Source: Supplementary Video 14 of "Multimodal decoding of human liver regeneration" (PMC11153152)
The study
The authors profile healthy and acutely failing human livers, and use mice given an overdose of acetaminophen (APAP, paracetamol), which kills hepatocytes around the central veins, to study how the liver repairs itself. Part of the work is intravital microscopy: the liver of a living, anaesthetised mouse is exposed, held gently against a coverslip and imaged by multiphoton microscopy.

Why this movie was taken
It is one of several close-up views of hepatocytes next to the injured area, filmed in the period 36-42 h after APAP. The mice are Hep;tdTomato reporters: a hepatocyte-specific virus (AAV8.TBG.Cre) switches on cytoplasmic tdTomato, so hepatocytes appear red. No other marker is shown. There is a single panel; a label marks the necrotic region, and white arrowheads mark the hepatocyte edge facing it. The methods give z-stacks every 10 min for 6 h; the printed clock (h:min:s) in this clip runs from 0 to about 1 h 50 min. Scale bar 5 µm.

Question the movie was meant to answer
What do hepatocytes bordering the necrotic region, and their edges facing it, look like over time?

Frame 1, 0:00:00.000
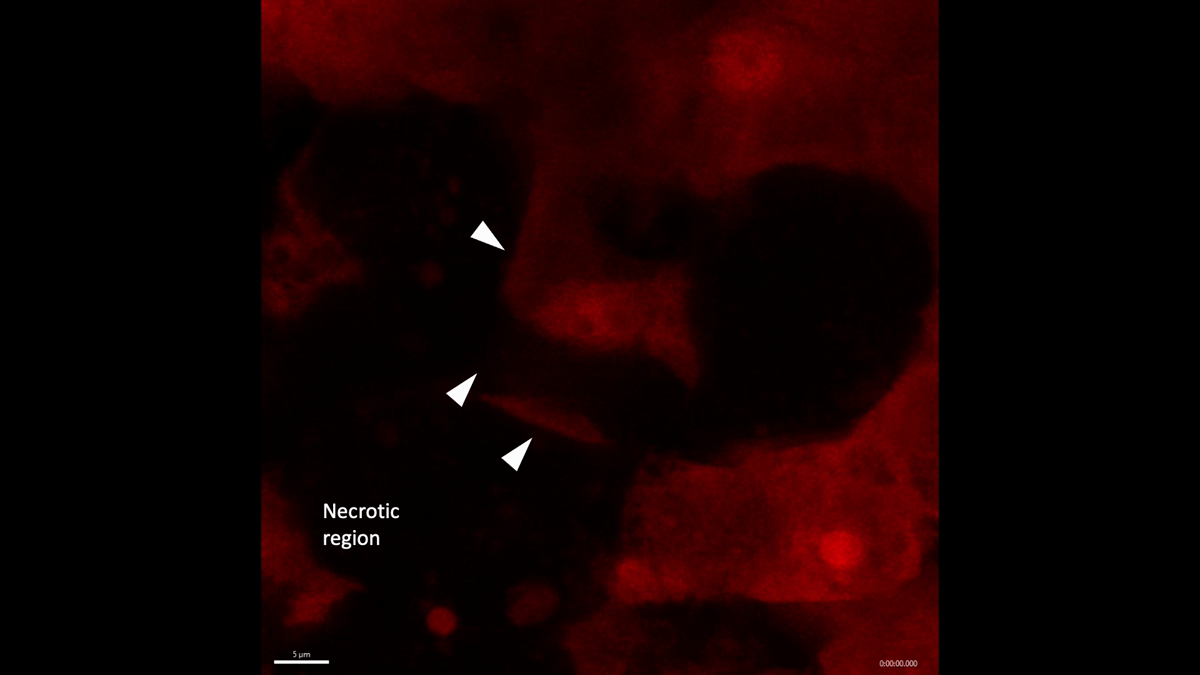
Hepatocytes normally form plates of polygonal epithelial cells, joined by junctions and bile canaliculi and bordered by sinusoids. Those around the central vein are rich in the cytochrome P450 enzymes that turn APAP into toxic NAPQI. In overdose this exhausts glutathione, damages mitochondria and kills those cells by necrosis, while hepatocytes farther out survive. Survivors can restore mass by dividing, but the gap must also be closed; this movie probes whether hepatocytes at its border keep a static edge or reshape and extend into it.

About a day and a half after APAP, surviving hepatocytes still retain cytoplasmic tdTomato, which suggests largely intact membranes, whereas the necrotic region has almost no reporter beyond scattered round bodies, probably remnants or blebs of dead cells. The marked border hepatocyte has a smooth upper edge, and below it a thin, tapered strip of tdTomato-positive cytoplasm about 12 µm long points into the necrotic region. It could be an early protrusion, or a slice through a cell lying mostly out of plane. The large rounded dark area behind this border may be a vessel, an unlabelled cell or a dead hepatocyte; tdTomato alone cannot tell. One frame shows shape, not movement, so migration remains untested.

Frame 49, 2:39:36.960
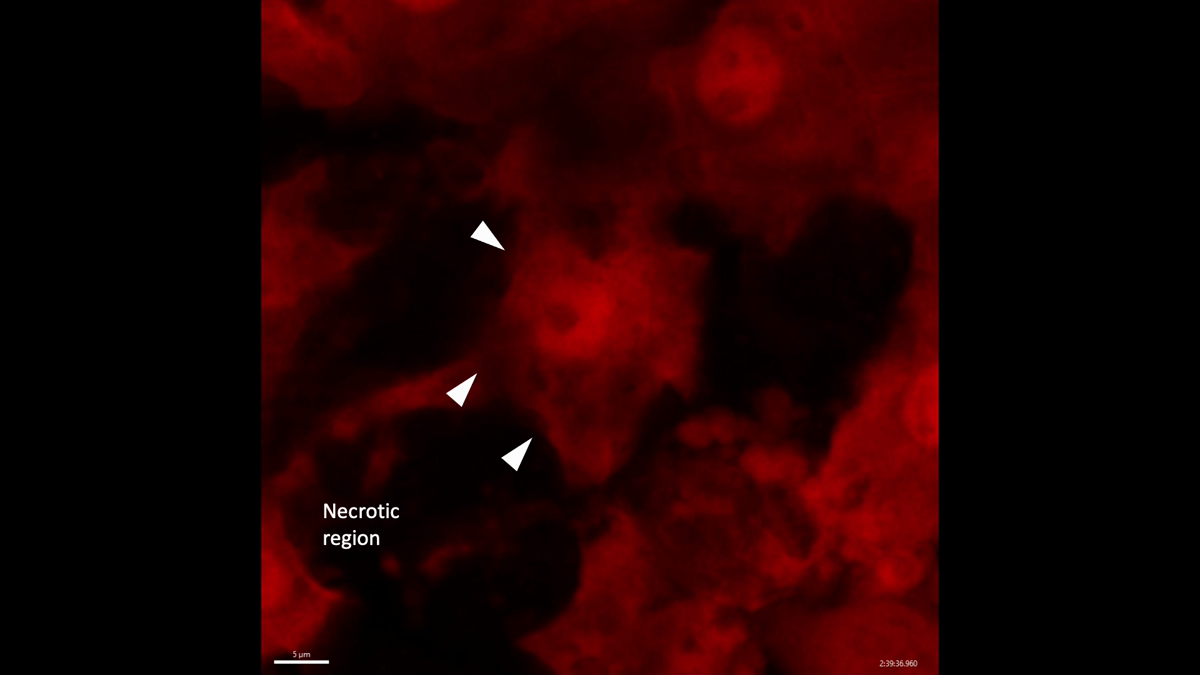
The border hepatocyte now spans a gap that had separated its body from the thin strip below. Faint tdTomato, about three times the level in the necrotic region, already lay in this gap at the start, and the strip ends as the rim of the filled part, so it was probably the cell's own lower margin, mostly out of plane. A process about 13 µm long also appears in the necrotic region, faint by about 50 min; it brightens along its length rather than steadily lengthening from its base. A dark seam separates it from the marked cell from 1:20 to 2:10, so it probably belongs to another hepatocyte. Spreading driven by actin could fill such extensions, but nuclei and nucleoli in the marked cell and its upper neighbour also sharpen, and process and gap dim together briefly at 2:20, so a shift in focal plane contributes; migration is supported, not proven.

Below, a neighbouring hepatocyte becomes mottled while keeping most of its tdTomato, its bright nucleus is lost from view, and round tdTomato bodies collect at its upper border late on. It may be blebbing and degenerating while its neighbour reshapes, although focus change could contribute. The large dark space also narrows, from about 480 to 280 µm², with its identity still unresolved.

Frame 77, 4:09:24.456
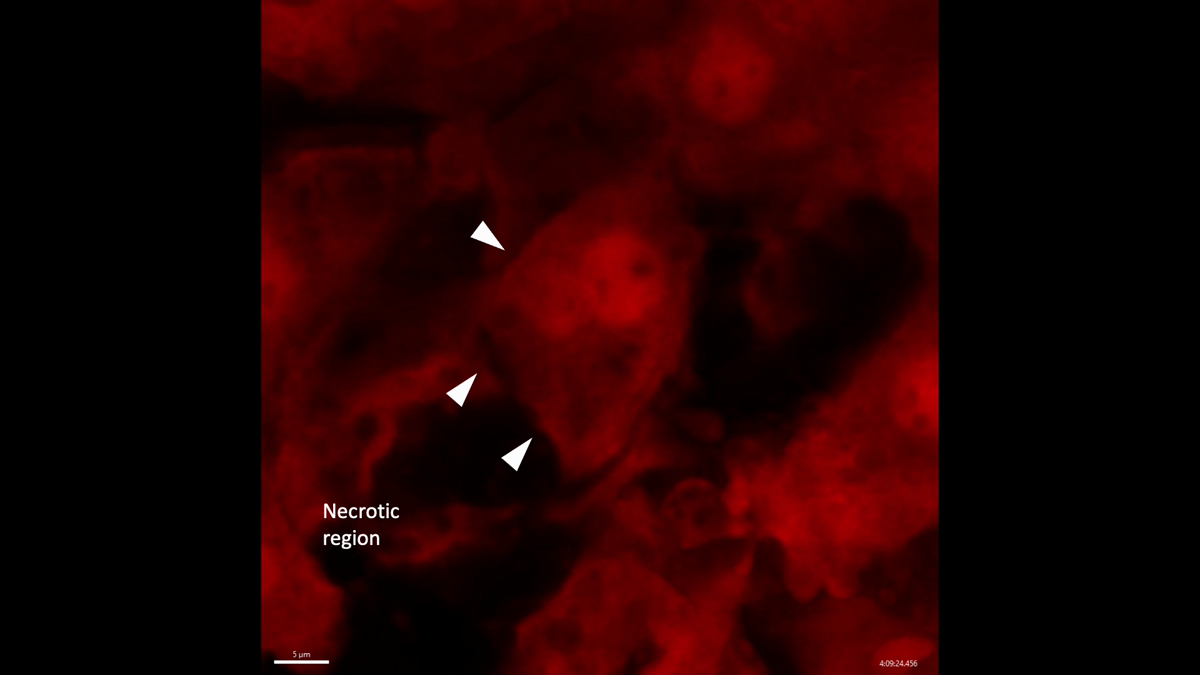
The clearest edge movement now belongs to the bright hepatocyte facing the mottled neighbour. Its front pulls back slightly near 3 h, mainly along its upper part, then pushes about 6 µm into the dim area and becomes ragged and lobed. That suits actin-driven spreading into space a failing cell gives up, though swelling or blebbing could also make such lobes. In that space, a rimmed, speckled body about 7 µm wide sharpens, then looks slightly smaller. Its interior is no brighter than its surroundings, whereas intact nuclei here are nearly twice as bright as their cytoplasm, so a vacuolated cell fragment or a phagocyte holding tdTomato debris is more likely than a nucleus.

The marked hepatocyte does not advance. Between about 3:00 and 3:30 its outline becomes smooth and spindle-like, and nuclear signal appears about 6 µm farther from the necrosis, perhaps the second nucleus of a binucleate cell. Nucleoli in its upper neighbour change too, so the plane probably shifted. The seam between this cell and the process, blurred by dim label for much of this period, sharpens into a narrow slit by 4:09, as expected of two hepatocytes lying side by side.

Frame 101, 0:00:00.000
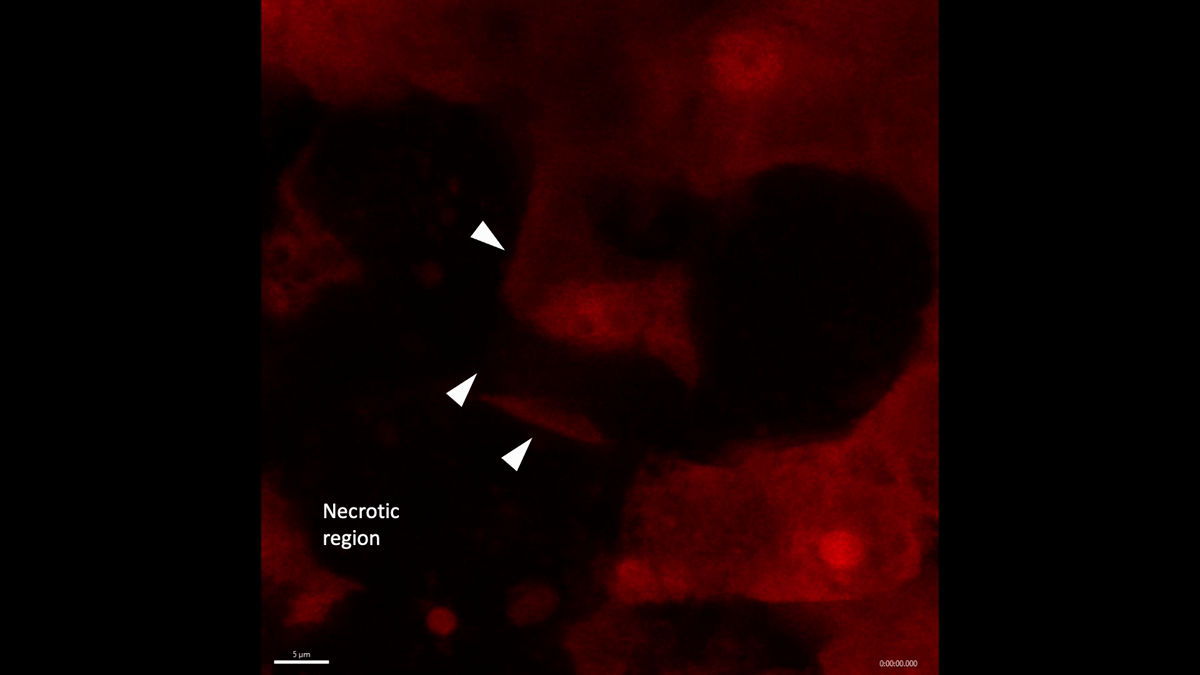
The bright lower hepatocyte keeps remodelling its front without lasting advance: it withdraws from the rimmed body near 4:39, presses back beside it with a bright patch by 4:49–4:59, and bears short, changing fingers. Cycles of actin protrusion and contraction could do this, as could blebbing. The rimmed body gains a bright crescent, then fades, its identity still open.

A nucleus is visible in this hepatocyte about 4–5 µm from where the "dying" neighbour's nucleus first lay, so they may be one surviving cell returning to focus; my account of death and invasion is weakened. The marked hepatocyte stays put and shows two adjacent nuclear profiles, supporting a binucleate cell.

The clock's return to zero restarts the clip; the tissue did not revert. Compared with that opening state, by 5:19 vacuolated tdTomato-positive cytoplasm occupies much of the formerly dark injured border, and the dark space is about half its first area. That fits hepatocytes spreading to close the gap, although a changed imaging depth could also reveal cells already there.

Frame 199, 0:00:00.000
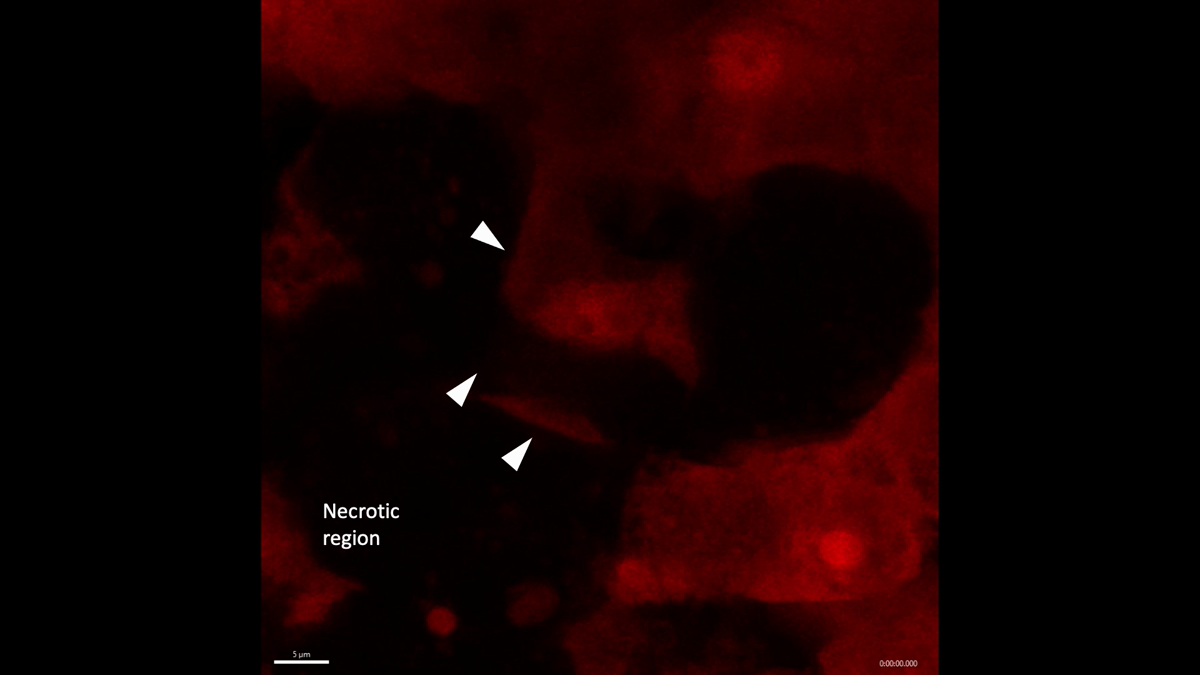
The clock's return to zero restarts the clip again, so the tissue has not reversed and this is no second episode of repair. The replay does help separate real movement from depth drift. The upper neighbour's nucleus stays in place at about 7 µm wide from roughly 1:40 to 4:30, limiting drift to probably a few micrometres. In the study's wider view of the same site, the unlabelled area falls by about two-thirds while many distant nuclei stay in view. Vacuolated hepatocyte cytoplasm fills much of the dark border here, so real spreading explains more of this than I allowed, although thin overlying cells could still contribute.

The lower neighbour's nucleus is only about 4 µm wide, uniformly bright and without clear nucleoli, then shrinks and dims by 1:40 as its cytoplasm becomes mottled. That resembles nuclear condensation and restores some weight to cell death, against my suggestion of one surviving cell. The process beside the marked hepatocyte merges with cytoplasm beyond the dark gap by 4:30, which supports its belonging to another hepatocyte.

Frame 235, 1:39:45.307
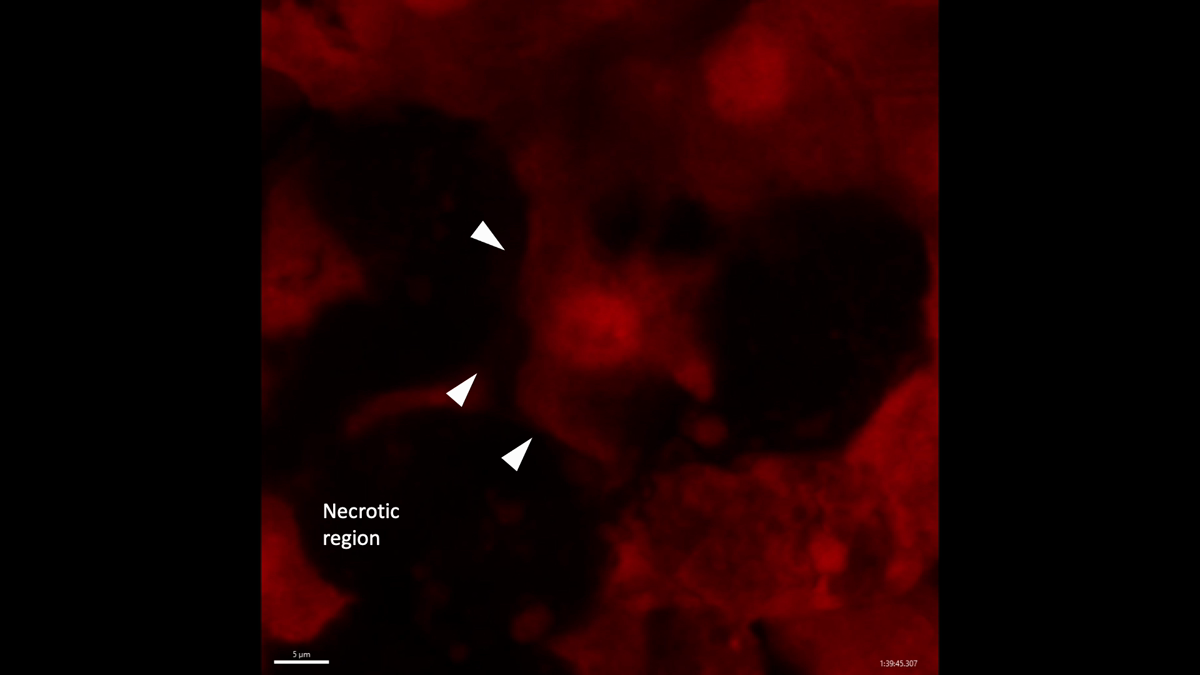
This is the same opening period replayed, and the lower neighbour's decline now has a clear order. By about 0:20 a bright crescent of tdTomato-positive cytoplasm lines its far side; by 0:50–1:10 a clear space opens beside the nucleus, and by 1:40 the cytoplasm is a mesh of small voids with an irregular margin. The nucleus moves only with the tissue until 1:30, then shifts about 1 µm toward the injury; it narrows from about 4 to 3 µm and turns angular. Vacuolation alongside nuclear condensation suggests degeneration, probably from failing mitochondria and ion pumps. The cytoplasm loses only about a fifth of its tdTomato signal and then recovers, whereas dying hepatocytes in the study's film from 24 h mostly empty within an hour, so this cell is damaged rather than demonstrably dead.

The marked hepatocyte's upper edge draws back by 1–2 µm, while cytoplasm brightens between its body and the thin strip mainly from 1:10 to 1:40. Its large nucleus emerges simultaneously and the upper neighbour's broadens, so depth drift probably contributes to this apparent spreading and perhaps to the nuclear narrowing. Two round unlabelled spaces persist beside its nucleus, possibly lipid droplets or vacuoles.

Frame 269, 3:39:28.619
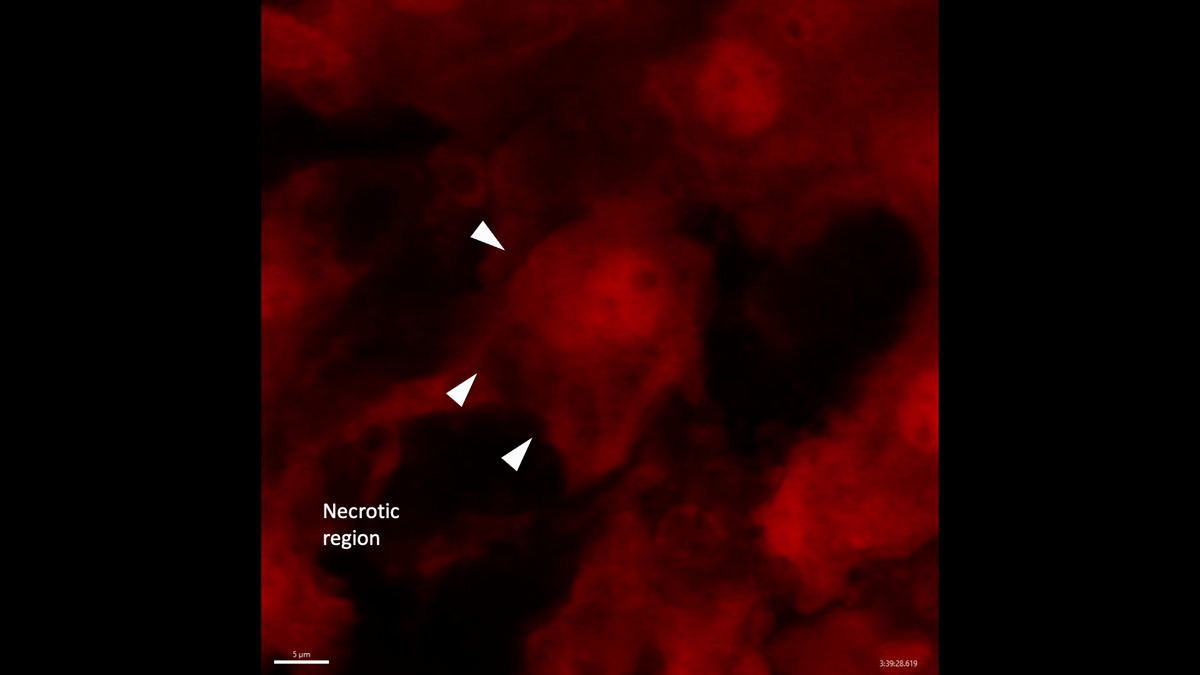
This stretch replays events already described, and shows the bright lower hepatocyte advancing on its failing neighbour by fits and starts, 6–8 µm in all between 2:00 and 3:40. Near 2:10 two arms cup the neighbour's rounded border; they blur at 2:20 but are clear again at 2:30, the lower one ending in a hollow tip. A blunt front pushes in by 2:50, partly withdraws along its upper part by 3:00, then returns by 3:30 with a bright, lobed margin. Such reversals suit cycles of actin protrusion and contraction, though blebbing remains possible.

The neighbour keeps most of its tdTomato to 3:40, and parts of its rim remain visible at 2:30 and 3:00. That argues against sudden leakage through a ruptured membrane: in the study's film of hepatocytes dying at 24 h, cytoplasm falls to background while nuclei stay bright. This cell is more likely being compressed, covered or carried partly out of the focal plane.

The marked hepatocyte holds position while vacuolated cytoplasm fills in beyond it, so border filling does not require this cell to migrate.

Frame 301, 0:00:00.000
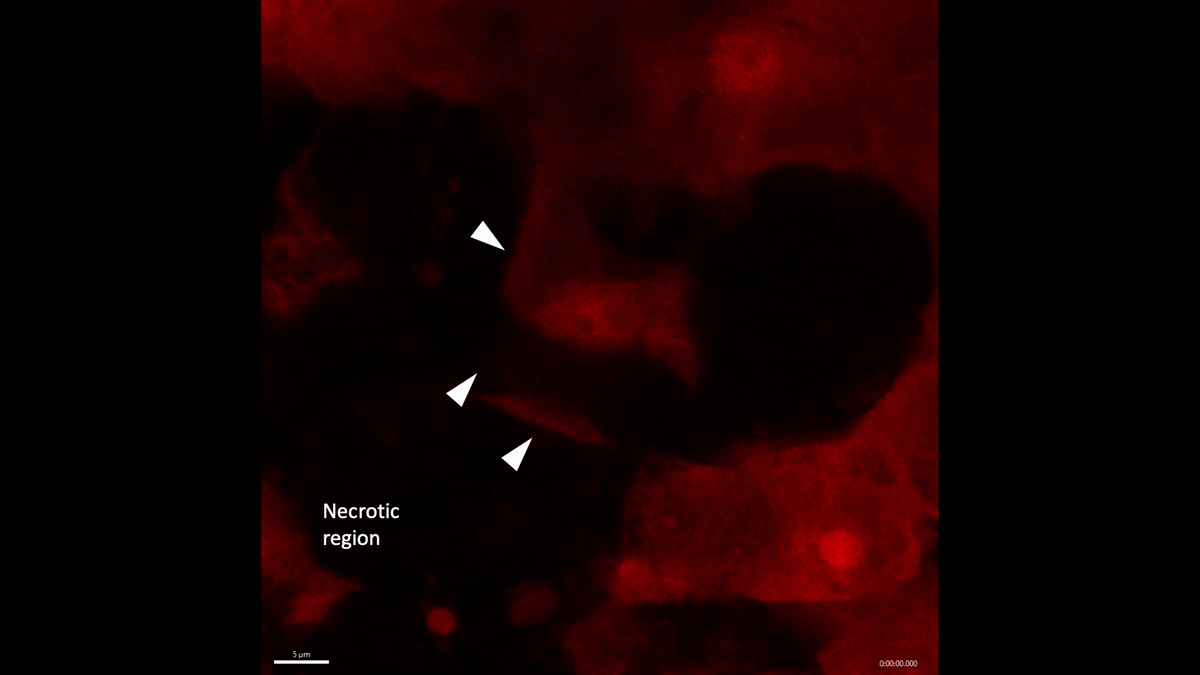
The bright lower hepatocyte ends this replayed stretch by trading a ragged front for a smooth one. Its fingered margin at 4:19-4:29 gathers into a bright patch against the rimmed body by 4:49, and by 5:09 the cell has a nearly straight lower edge, about 3 µm back, with a bright corner. Cortical actomyosin tension probably smooths the edge as protrusions retract, though a changed optical section could do the same. Small tdTomato-positive fragments below it could be shed blebs or retraction remnants, or parts of another cell.

The rimmed body holds several dark voids and a shifting bright crescent before blending into its surroundings. This too suits a vacuolated cell fragment or a debris-laden phagocyte better than a nucleus.

The marked hepatocyte holds its border while two similar nuclei become distinct. With no mitotic figure visible, this fits an existing binucleate cell coming into focus, not division. The clock's return to zero restarts the clip and reverses nothing.

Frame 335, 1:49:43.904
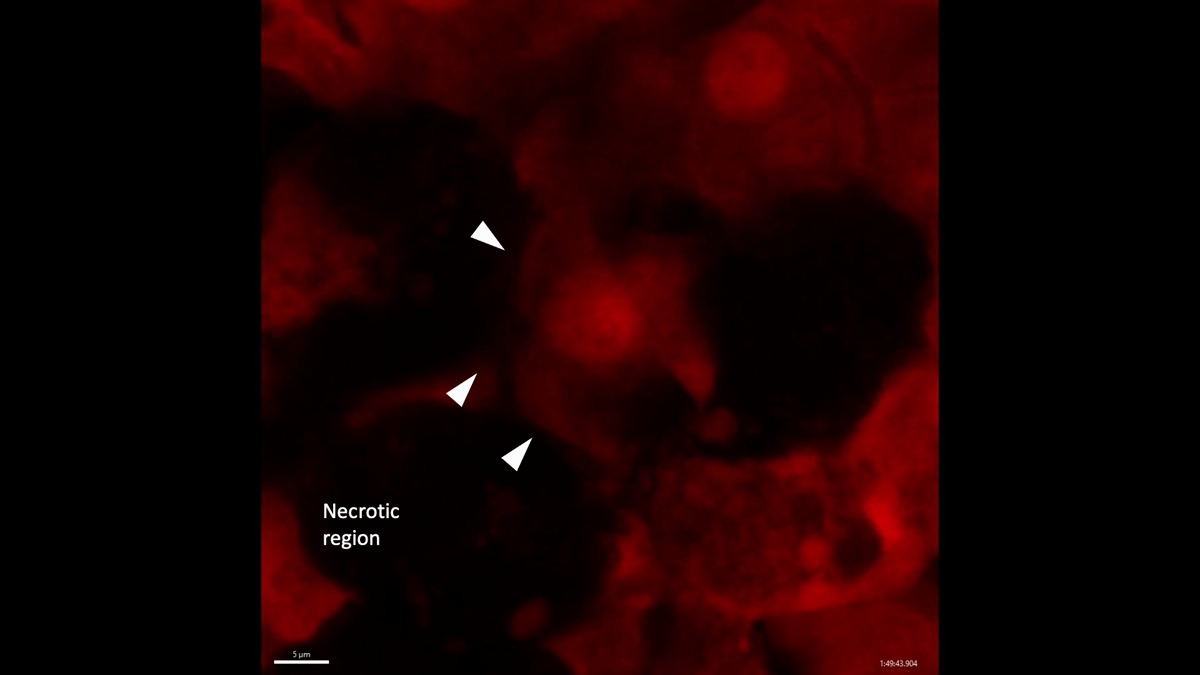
This replay of the opening period shows the lower hepatocyte degenerating from within while a firmer front forms beside it. Its cytoplasm turns from nearly even to a mesh of small voids, and its nucleus falls from about 4 to 2.5 µm and dims, mostly after 1:10. That still suits nuclear condensation, but the upper neighbour's and marked cell's nuclei sharpen over the same period, so a depth change may share the cause.

The clear space beside that nucleus compacts by 1:50 into a round void about 4–5 µm wide, capped by a bright tdTomato-positive patch of the adjoining hepatocyte. It could be a swollen vacuole or part of an unlabelled leukocyte; neutrophils, monocytes and macrophages clear necrotic debris in other APAP work (PMC11696981).

The dark seam between the process and the marked hepatocyte, clear from 1:20 to 1:50, shows again that the two are probably separate cells. A rounded body, perhaps a bleb, appears at the marked cell's inner tip from 1:30.

